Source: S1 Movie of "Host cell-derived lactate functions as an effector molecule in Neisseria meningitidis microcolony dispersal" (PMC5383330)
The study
The authors use live-cell time-lapse microscopy to study microcolonies, the aggregates that Neisseria meningitidis forms through pilus-pilus interactions, and ask whether human epithelial cells, or substances they release, influence them.

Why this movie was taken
It tests conditioned medium without host cells in the well. Wild-type strain FAM20 (serogroup C) was left in liquid DMEM with 1% serum at 37°C and 5% CO2 for 3 h to form microcolonies. Sterile-filtered medium, collected from a confluent layer of FaDu human pharyngeal cells (uninfected unless stated otherwise; 5 h collection is standard), was then gently added at a 1:1 volume ratio. A companion movie shows plain DMEM added instead. Single panel, greyscale, no fluorescent marker described; small dots are bacteria and the large round clusters are microcolonies. The movie starts 10 min after addition and covers 20 min in 83 frames (about 15 s per frame if evenly spaced; interval not stated). 20x or 40x objective; no scale bar or clock visible.

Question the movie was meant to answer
What, if anything, happens to preformed microcolonies after medium conditioned by host cells is added, and when?

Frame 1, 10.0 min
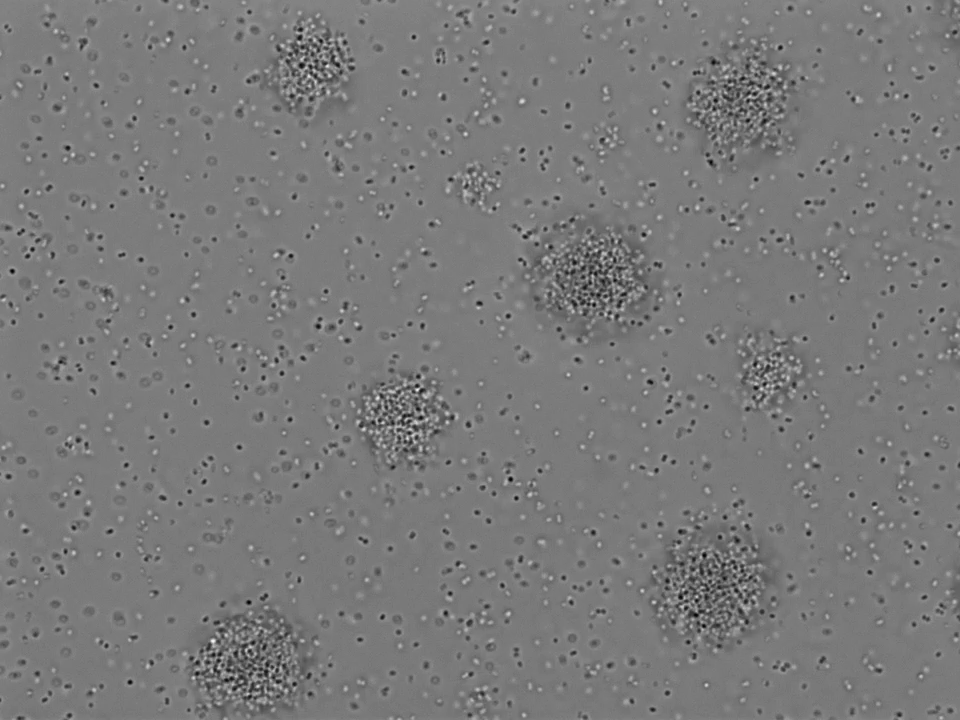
Meningococci are holding together here as microcolonies, round three-dimensional aggregates of many diplococci, while numerous single cells, pairs and small clusters lie between them. In other work, these aggregates are held by type IV pili, retractile fibres that contact pili on neighbouring cells. The ATPase PilF drives pilus extension and PilT drives retraction, so the bonds keep forming and breaking, and the aggregate behaves somewhat like a viscous droplet that rounds up. Clustering probably helps the bacteria colonise the throat, whereas leaving a cluster would let single cells spread across the epithelium or to new sites.

The experiment asks whether pharyngeal cells release something that shifts this balance. With no host cells in the well, any response must come from the medium or the act of adding it, which the plain DMEM movie controls for.

Ten minutes after addition, several large microcolonies remain densely packed at their centres, but their margins are ragged, with loosely spaced cells around them, and the smaller ones look more open. This could be early loosening, cells still joining, or disturbance from pipetting. The free bacteria may never have aggregated, so one frame cannot show that dispersal has begun.

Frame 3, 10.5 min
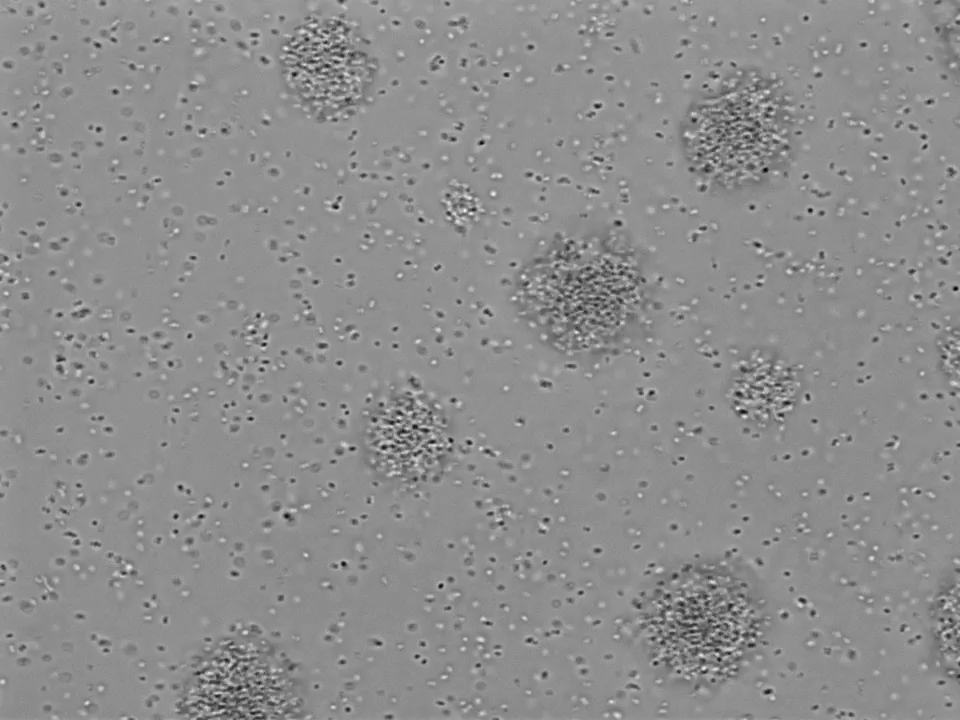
The microcolonies are staying cohesive while the medium carries them along. Every large aggregate survives the half minute at about its earlier size with a dense core, and none breaks apart or sheds an obvious stream of cells. They move mostly the same way but by different distances, and others drift into view at the edge. This suggests they are suspended or only loosely resting on the bottom, probably carried by residual flow from the addition or by convection, rather than crawling on their pili.

Their outlines change only slightly: the uppermost aggregate looks rounder and the smallest cluster more compact. Pilus retraction could do this, but so could tumbling or a shift in focus. The cells' stretched look, shared by clustered and free bacteria, is probably motion smear, not elongation or alignment.

The ragged margins have not visibly frayed further, so early loosening gains no support yet. If the conditioned medium contains an active factor, its effect on cohesion is not yet evident.

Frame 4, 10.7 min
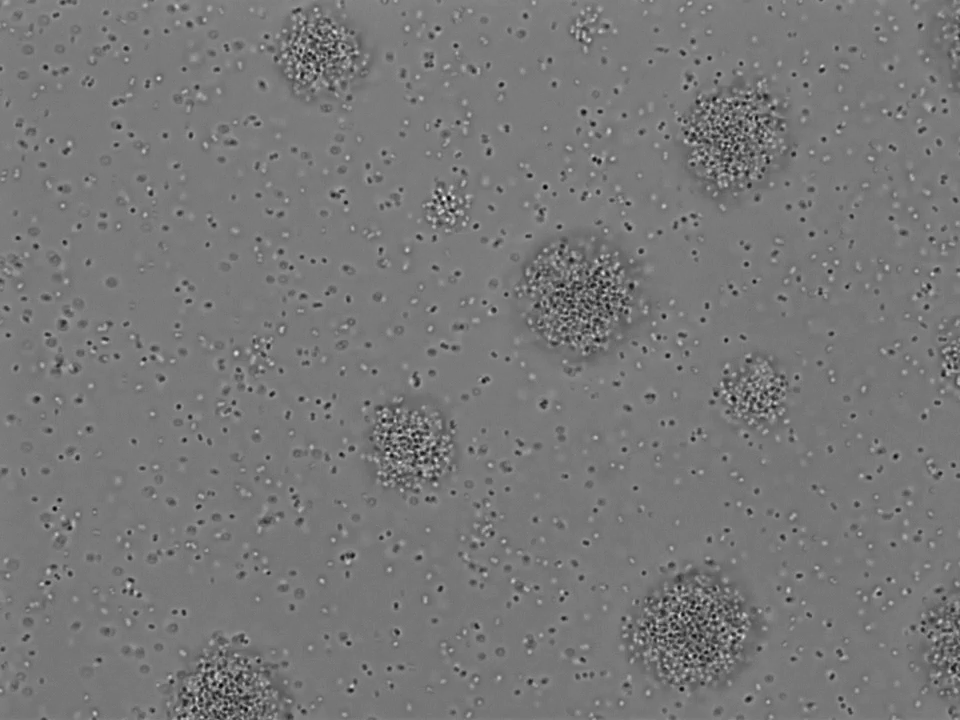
The microcolonies are still holding together. Each large aggregate keeps about the same size and a crowded centre, and none has split, merged or visibly released cells. The meningococci now appear as round cocci and short pairs, both inside the clusters and free in the medium. This supports the earlier reading that their stretched shape was motion smear, and suggests that the medium was moving more slowly when this frame was captured.

The aggregates have shifted only slightly and not all in the same direction, which fits weak residual flow with some tumbling better than active travel. The central microcolony looks a little rounder with fewer cells trailing at its margin, but sharper imaging or a turn could account for that.

Individual cells can now be told apart within the clusters, but this reflects the loss of smear and does not show that they have moved apart. Pilus-mediated cohesion therefore appears intact, with no visible response to the conditioned medium yet.

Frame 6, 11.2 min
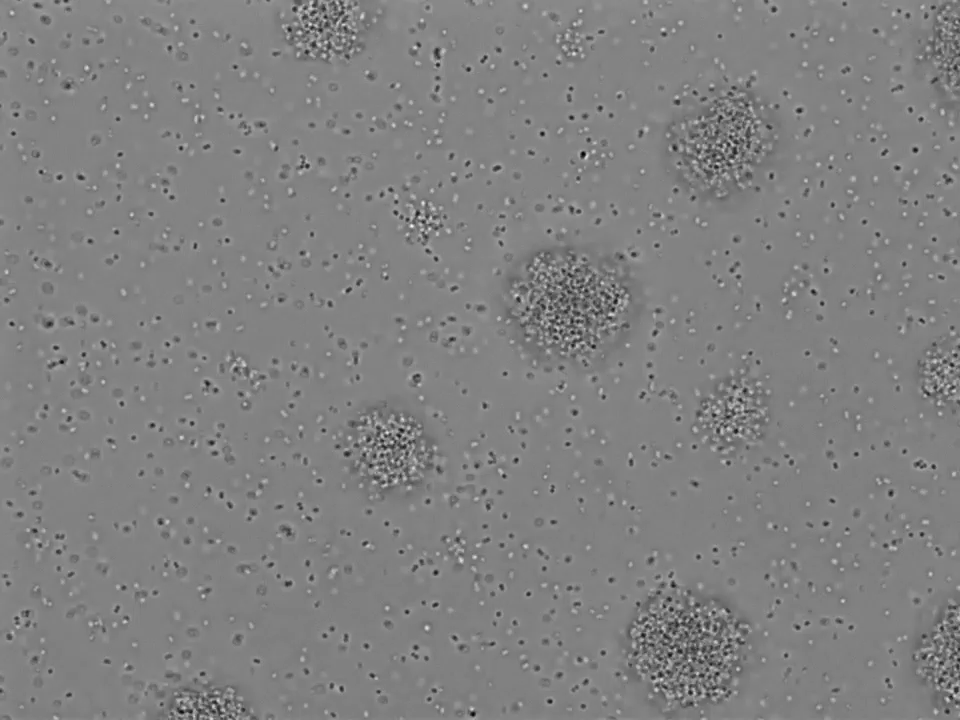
The larger microcolonies are still cohesive, but the smaller ones may be starting to loosen. The medium-sized aggregate beside the central microcolony looks more open at 11.2 min, with wider gaps between cells and more cells scattered around its rim. The small cluster on the other side of the central microcolony has also become less compact. By contrast, the largest aggregates keep their size and crowded centres, and no aggregate has split or visibly shed a stream of cells.

If this loosening is real, weaker pilus-pilus bonding would probably show first in small clusters, where a larger share of cells sits at the surface with fewer neighbours to hold them. Tumbling or a change in focal depth could produce the same look over half a minute, so a response to the conditioned medium remains unproven.

The aggregates drift unevenly, the uppermost moving opposite to most others, which fits local eddies carrying suspended clusters. Persistent opening while the clusters drift would favour true loss of cohesion.

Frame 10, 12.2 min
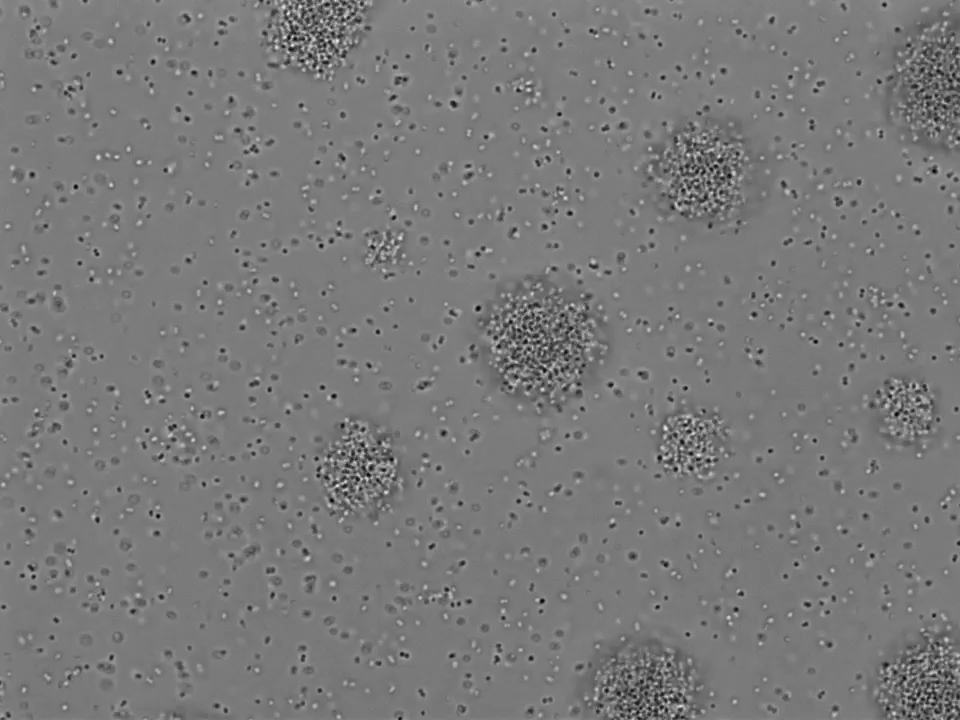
The microcolonies remain cohesive, and the early loosening I suspected at 11.2 min has not held up. The medium-sized aggregate that had looked open changes outline as it drifts, then appears rounder and more tightly packed by 12.2 min. The small cluster on the other side of the central microcolony is also compact again. Such reversible opening fits tumbling, focal change or brief rearrangement of cells better than lasting loss of pilus-pilus bonds.

The central microcolony passes through notched and angular outlines before looking rounder, while keeping its size and crowded core. Pili that continually bind, retract and release could let cells shift this way without leaving, although rotation of an uneven aggregate would look similar. The faintest small clusters also vary, but their cells cannot be followed well enough to show dispersal.

Most aggregates now drift in roughly the same direction at different rates, so the medium is probably still carrying them. Twelve minutes after addition, there is no clear response to the conditioned medium.

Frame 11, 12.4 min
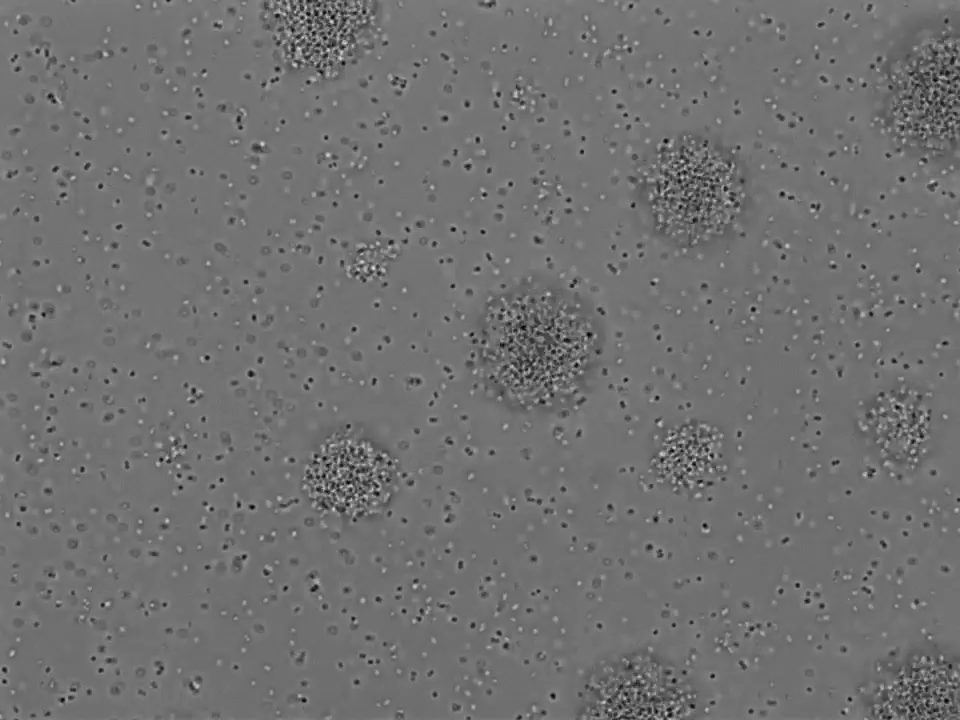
The microcolonies are still holding together, with no clear response to the conditioned medium. Over these 15 seconds or so, the large aggregates keep their size and crowded cells, and none splits, merges or sheds a visible stream of bacteria. Most drift the same way by different distances, as expected if the medium is still carrying them.

The medium-sized aggregate farthest from the central microcolony, on the same side as its compact neighbour, now looks sparser, with wider gaps between cells. The small cluster on the opposite side of the central microcolony is slightly drawn out. Weakened pilus-pilus bonds could cause both changes, but similar opening reversed earlier, and a turn or focal shift would look much the same. The nearby aggregate of similar size stays compact, which argues against a uniform loss of cohesion. Lasting opening across several clusters, with more free cells around them, would be better evidence of dispersal.

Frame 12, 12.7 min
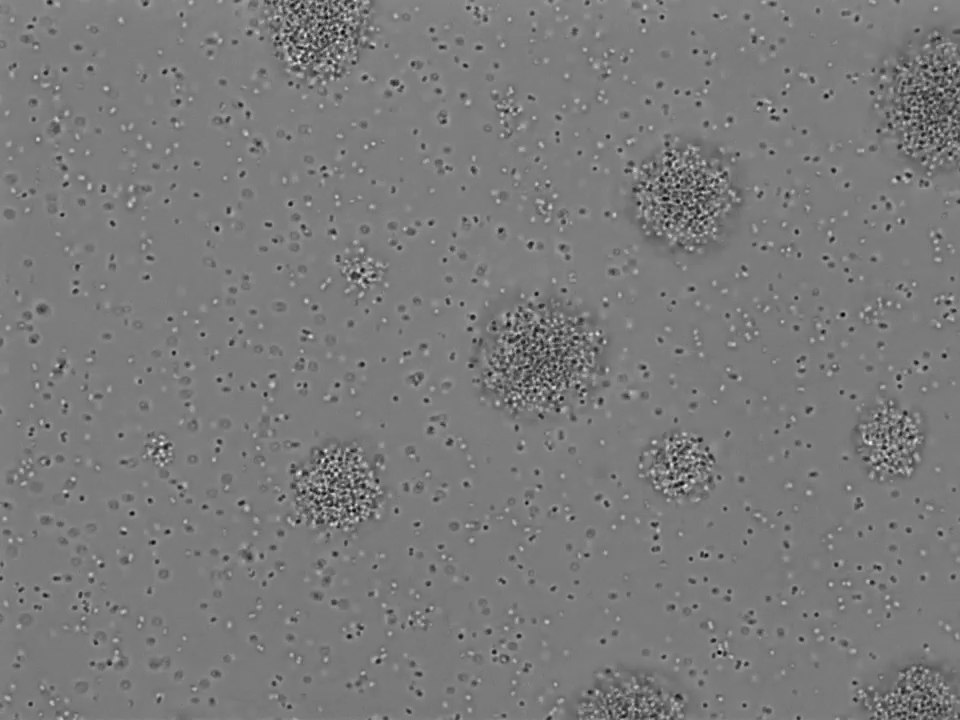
The microcolonies are still cohesive, and the aggregate that looked sparse at 12.4 min has not come apart. About 15 seconds later, its cells again form a rounder, tighter cluster, so that opening probably came from tumbling, a focal shift or brief rearrangement. Because it reversed so quickly, it is poor evidence for lasting loss of pilus-pilus bonds.

The small cluster on the opposite side of the central microcolony has changed from drawn out to a knot with a few cells loosely around it. These could be peripheral cells held by fewer pili, or free neighbours passing close by; detachment cannot be followed. The central microcolony keeps its crowded core, with a slightly more uneven rim, but sheds no visible stream of cells.

Nearly all the aggregates move the same way along one axis while differing sideways, so flow still seems to carry them. The conditioned medium has produced no clear dispersal yet.

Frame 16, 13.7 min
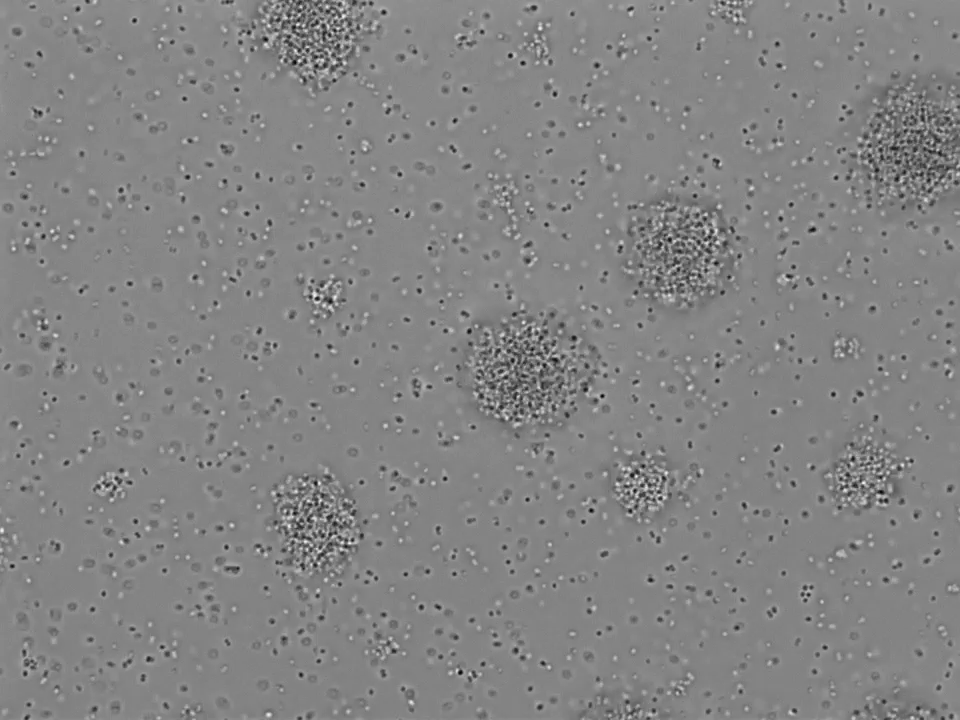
The microcolonies are still cohesive, with no clear dispersal nearly 14 minutes after addition. The central microcolony and its large neighbours change outline from moment to moment but keep their size and crowded cores, so most of their pilus-pilus bonds are probably holding.

The medium-sized aggregate next to the central microcolony ends with a smaller compact core and a few cells lying loosely beside it, while the one beyond it has a more ragged rim. Peripheral cells may be leaving, but both outlines fluctuate over the interval, and turning or focal change could produce this. Conversely, a scattered group of cells between the large aggregates becomes a small knot that persists as it drifts. If those cells truly drew together, their pili can still bind and retract.

The upper neighbour moves closer to the central microcolony, mostly in a quick early shift that then slows, without touching it. This fits an uneven pulse of flow better than attraction between aggregates.

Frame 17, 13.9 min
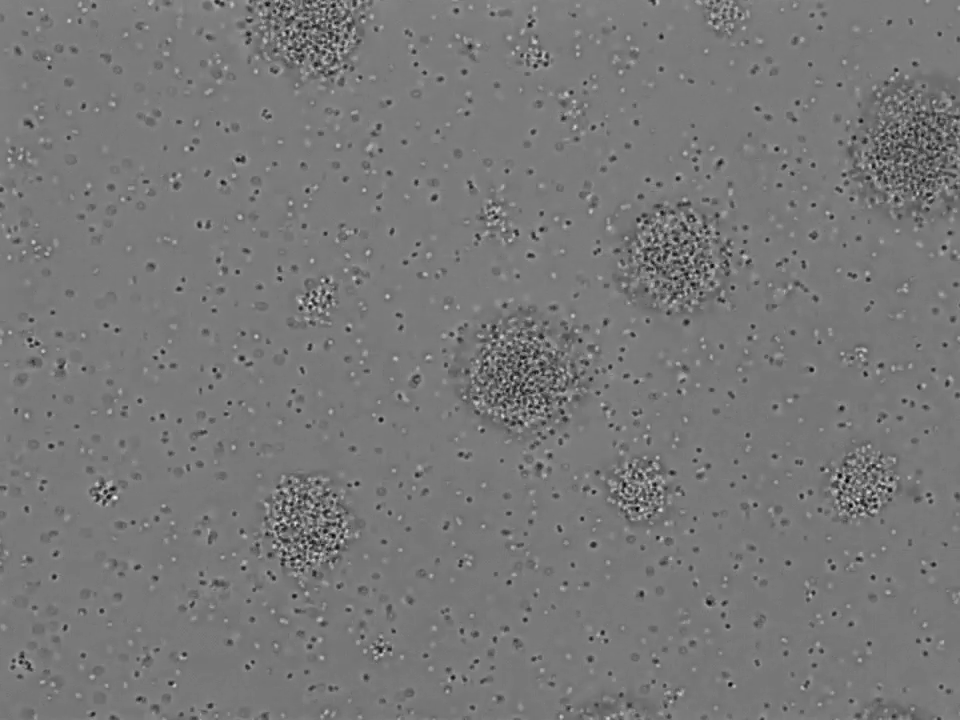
The microcolonies are still cohesive, but the largest may be loosening at their surfaces. The central microcolony keeps a crowded core, now with a broader fringe of sparser cells, and its upper neighbour and the largest aggregate at the field's edge show a similar fringe. If real, this is where weakening pilus-pilus bonds could show first, because surface cells have fewer partners. A small focal shift through a rounded aggregate would also blur its margin, and no cells can be followed leaving.

The smaller aggregates do not share one trend. The medium-sized aggregate farther from the central microcolony has lost its ragged rim and is rounder, which weakens the earlier suggestion that its peripheral cells were leaving. Its nearer neighbour is slightly more open, and a faint knot above them has spread into loose groups, while a tiny cluster on the opposite side is tighter. Such mixed changes fit turning or local rearrangement better than general dispersal. The aggregates drift only slightly, so flow is probably weak.

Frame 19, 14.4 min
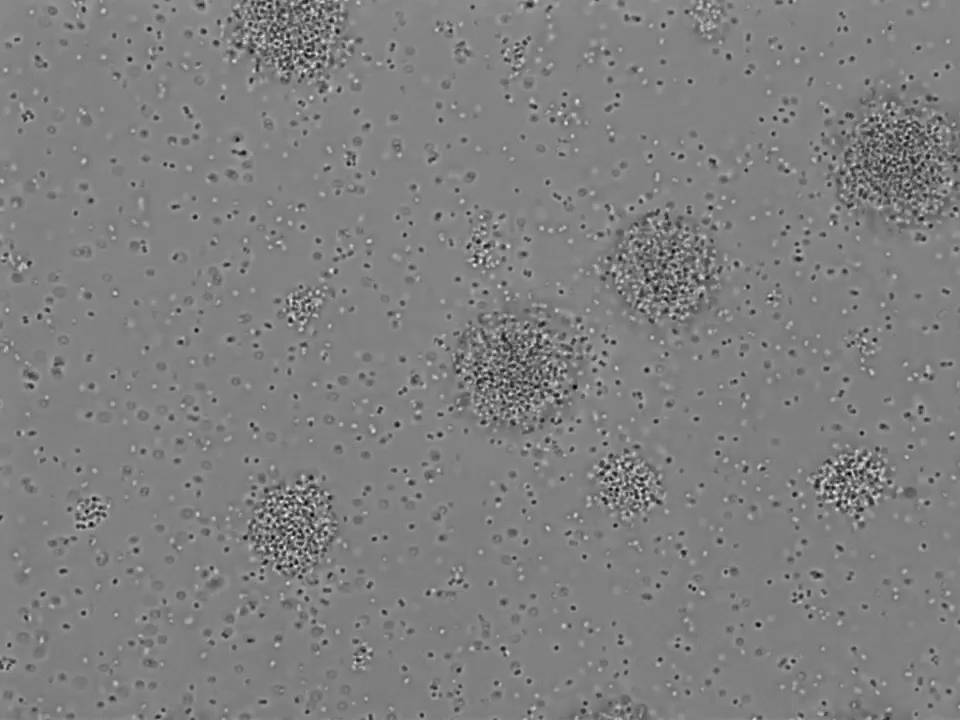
The microcolonies are still cohesive, but the large ones may be starting to loosen. The central microcolony is now broader than at any earlier time: its crowded cells reach farther out and sparse cells lie beyond them, mainly along one side. Its upper neighbour narrows briefly, then looks broad and round again, and the largest aggregate, drifting further into view, has loosely spaced cells around a crowded core. The area of the field crowded with cells is also slightly above its earlier range. Surface cells losing pilus-pilus bonds would do this. The change is small, so turning, focal height and the largest aggregate entering the field could still account for it.

The medium-sized aggregate farther from the central microcolony is ragged again, and its nearer neighbour has a slightly looser rim. Because such rims have formed and closed before, they fit cells shifting on transient pilus bonds, or rotation, as well as early detachment. No aggregate splits or visibly sheds a stream of cells. Most drift the same way by modest, unequal amounts, as expected of weak flow. A response to the conditioned medium is possible but not yet shown.

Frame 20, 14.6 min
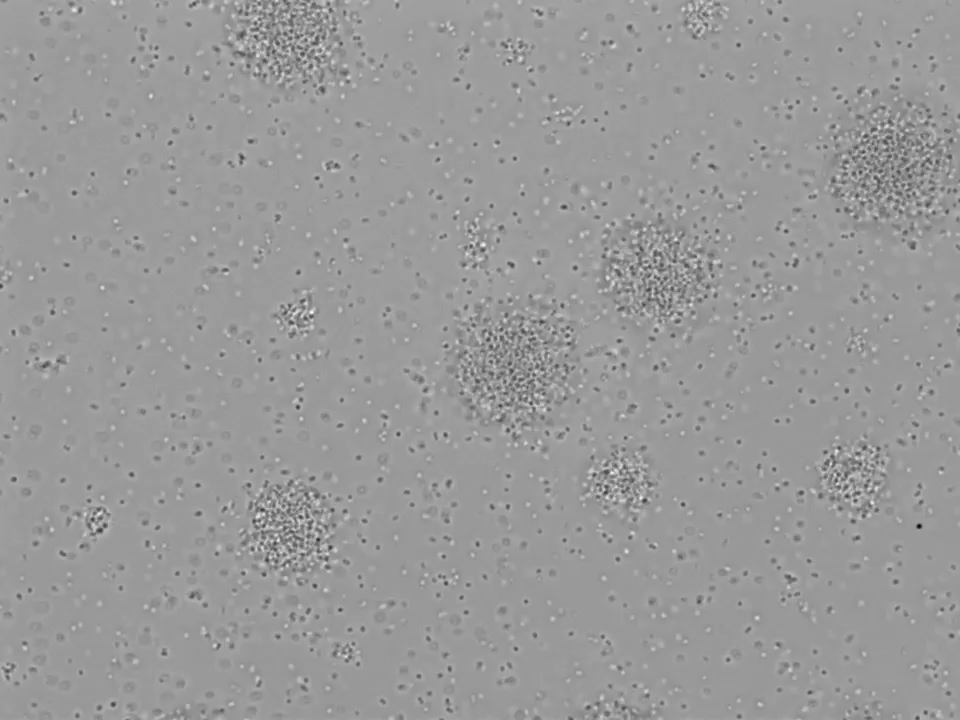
The microcolonies are still cohesive, though the rims of several look looser than about 15 seconds ago. The upper neighbour of the central microcolony has a more diffuse margin with more sparse cells beside it, and the central microcolony stays as broad as it had become at 14.4 min. Free bacteria lose contrast at the same moment, so a shift in focus or exposure probably explains why cells within the central and largest aggregates seem less tightly packed. It explains the breadth of the central microcolony less well, because that was already present in a sharper frame. Each large aggregate keeps a recognisable core, and no cells can be followed leaving.

The large aggregates are therefore the better candidates for lasting surface loosening. The medium-sized aggregate nearer the central microcolony keeps about the extent it has had throughout, and its farther counterpart, ragged at 14.4 min, is rounder again, so those cells probably rearranged or turned with the cluster. Aggregates drift by small, unequal amounts in differing directions, consistent with weak local flow. General dispersal is still not evident.

